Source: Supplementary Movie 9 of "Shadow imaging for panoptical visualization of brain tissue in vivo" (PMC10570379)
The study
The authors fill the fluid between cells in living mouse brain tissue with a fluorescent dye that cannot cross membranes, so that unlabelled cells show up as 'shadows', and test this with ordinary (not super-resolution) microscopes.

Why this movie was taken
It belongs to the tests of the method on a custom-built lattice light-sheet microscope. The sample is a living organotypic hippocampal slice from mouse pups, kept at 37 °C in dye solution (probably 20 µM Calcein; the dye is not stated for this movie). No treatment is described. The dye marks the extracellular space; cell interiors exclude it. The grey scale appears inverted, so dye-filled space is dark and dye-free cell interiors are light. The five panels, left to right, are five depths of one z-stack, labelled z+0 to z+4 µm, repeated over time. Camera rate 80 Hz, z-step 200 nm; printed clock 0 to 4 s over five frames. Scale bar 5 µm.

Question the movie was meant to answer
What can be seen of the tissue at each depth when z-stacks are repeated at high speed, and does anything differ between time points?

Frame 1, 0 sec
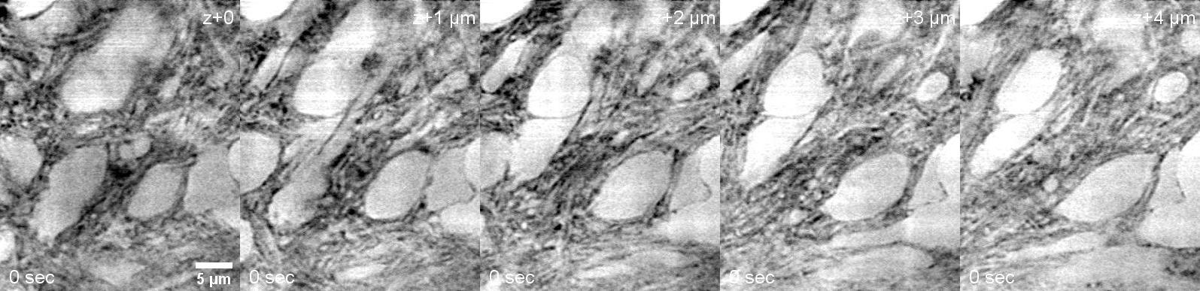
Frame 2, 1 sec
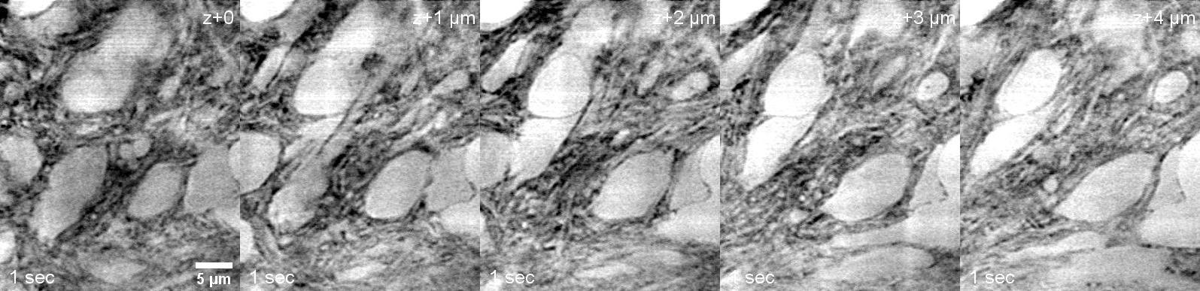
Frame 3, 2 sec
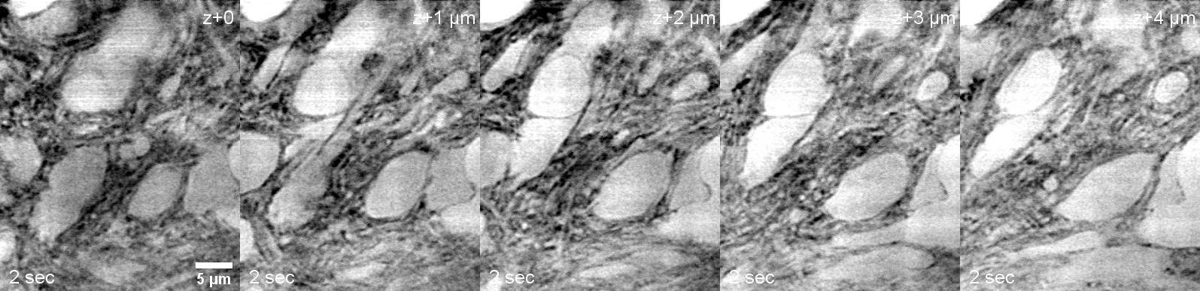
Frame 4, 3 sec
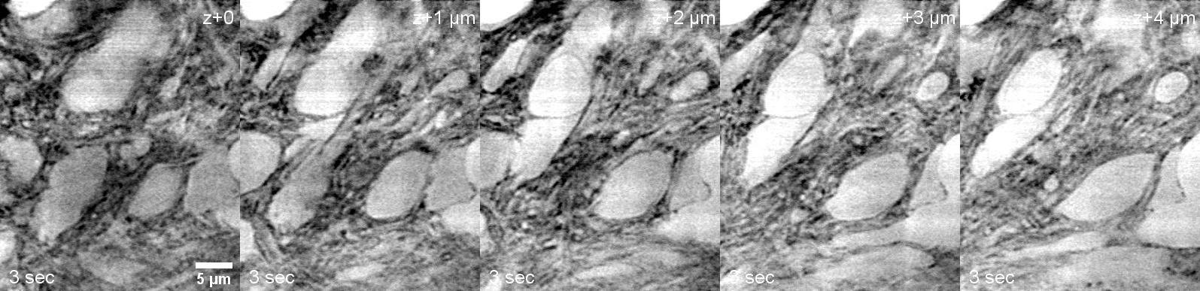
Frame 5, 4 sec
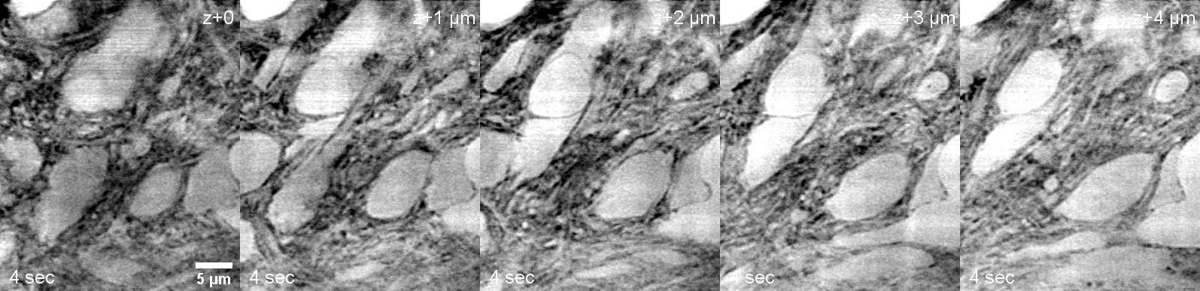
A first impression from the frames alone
One dye-filled compartment loses its signal within 4 s while dye-filled neuropil around it does not. Frames: the patch is among the most dye-rich places at 0 s, then fades every second at z+0. By 4 s its interior resembles ordinary mottled neuropil, and at z+1 a rounded profile poorer in dye than its surroundings is left. Bordering somata and processes do not move with it. Established: open extracellular dye is replenished by diffusion as it bleaches, so one place fading alone suggests dye without access to that supply. Inference: dye sealed in a damaged process, bleb or large vesicle and bleaching, or dye bound to debris or an autofluorescent body that bleaches. A reverse reading is also possible: a leaky process reseals and clears its dye, or a process swells into a fluid pocket. If the sealed-pool reading holds, selective fading could separate trapped from exchanging dye in shadow images.

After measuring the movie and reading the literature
One dye pocket fades while surrounding dye holds
In one movie of living brain tissue bathed in dye, a single pocket about 2–3 µm wide lost much of its dye signal in four seconds while the dye around it did not; dye trapped there and bleached by the light is the likeliest cause, but this was not tested.

The decisive tests (a dark pause, two light doses, a dye-free image, the planes between panels) cannot be run on this file. What follows is one body in one movie: the fade is seen, its cause is inferred.

Shadow imaging rests on renewal: dye in the fluid between cells is replaced as it bleaches. A place that fades alone is therefore either not open fluid or has changed shape.

The first reader's patch is real. Beside the lower-left soma at z+0, and at the same position 1 µm deeper, a compact body falls steadily over five time points (245 to 196 and 217 to 161 display levels) while the dye-rich neuropil around it rises. It is the strongest fading site in both panels, its normalised fall is more than twice the largest in about 1,700 random disks per plane, and it is 1 of 16 dye-rich peaks per panel with a clear fall. By ratio alone it is not unique: two edge sites fall as far.

Simple artefacts do not account for it. Drift is below one pixel, the surround keeps its plane, and a change of display scale cannot dim one bright peak. The ceiling clips nearly half the z+0 patch at the start, so sizes and rates are approximate.

The loss happens in place: early and late loss maps overlap beyond chance. No advancing edge was found, so swelling into a fluid pocket is unlikely. At z+1 a rounded profile poorer in dye remains, and the loss roughly fills it. Dye held in a membrane-bound body and bleaching would look like this. Movie 8 shows dye-filled vacuoles inside a pale cell, and the authors say damaged cells and microglia take up dye.

Other measurements are less kind. One baseline gives 13 % loss per second in both planes, others give 8 to 22 % with unequal planes, and at z+1 the loss does not slow with time. I put trapped bath dye bleaching at about 55 %, bound dye or autofluorescence at 20 %, and light-independent clearance or quenching at 12 %.

The paper does not report the event; its bleaching plot covers whole fields in two other microscopes, and Fig. 3 is static. The principle is known: an intravital study found replenished interstitial dextran bleaches less than cell-confined protein. What is left as new is this one case with a single dye. No opened movie can repeat it. It is a useful warning that a dye-rich spot in one stack may not be extracellular space, not a discovery.

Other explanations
(1) Non-exchanging fluorescence that is not trapped bath dye (dye bound to debris, or autofluorescence), bleaching: about 20 %. Same place and kinetics expected. Against: the rounded profile with internal structure; authors see no appreciable autofluorescence after laser lesions without dye, which does not test this body.
(2) Light-independent loss: a leaky process reseals and clears, a vesicle empties, or calcein is quenched: about 12 %. Fits the in-place loss and the late speeding at z+1. Not excluded.
(3) The body itself moving or changing shape axially, alone: about 6 %. The surround keeps its plane and loss overlaps in place, but the planes between panels and above z+0 are unseen, so it is not excluded.
(4) A process swelling into an open fluid pocket: about 4 %. Would give an advancing edge or moved neighbours; neither measured.
(5) Global drift, focus or display scaling: about 3 %. No global rescaling dims 1 of 16 bright peaks. Clipping and drifting background change the size of the effect, not its presence.

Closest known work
Nearest result, PMC8341626 (opened, passages): intravital negative contrast; its text says that under continuous scanning, interstitial FITC-dextran bleaches less than cell-confined DsRed because it is replenished (its Fig. 3i, not viewed). Same principle; differs in using two fluorophores, in bone marrow. Left as new: one dye-rich body fading alone next to stable dye in one light-sheet shadow movie.
PMC10570379 (source, opened): same tissue; states replenishment and dye in damaged or phagocytic cells; does not show held dye fading.
PMC10902105 (opened, passages): shadow-imaging review; replenishment practically removes bleaching; no fading pool in the passages read.
PMC9373304 (opened, passages): bleach kinetics separate probes and autofluorescence; not open versus sealed dye.
PMC10521345 (opened, passages): calcein enters cells after long fixation in organotypic slices; no selective fading in the passages read.
PMC3557157 and PMC3415426 (abstracts only): loss-in-photobleaching and bleaching-during-imaging methods.

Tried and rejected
Display rescaling as the cause: rejected. xy drift and whole-tissue plane shift: rejected. Advancing edge/swelling: not supported. Correlation of loss with initial brightness (0.71 and 0.84) not used, because loss contains the initial value. Equal loss rate in two planes, used in my first draft as evidence for one light dose: withdrawn, since it depends on baseline and the step losses differ. Laser power as evidence of a high dose: weakened, because exposure is shorter at 80 Hz. Fade at z+3 and z+4: about 10 and 3 levels. Movie 4: strongest sites z about -6, drift up to 0.7 px. Movie 7: laser damage and microglial motion. Movie 14: no time axis.

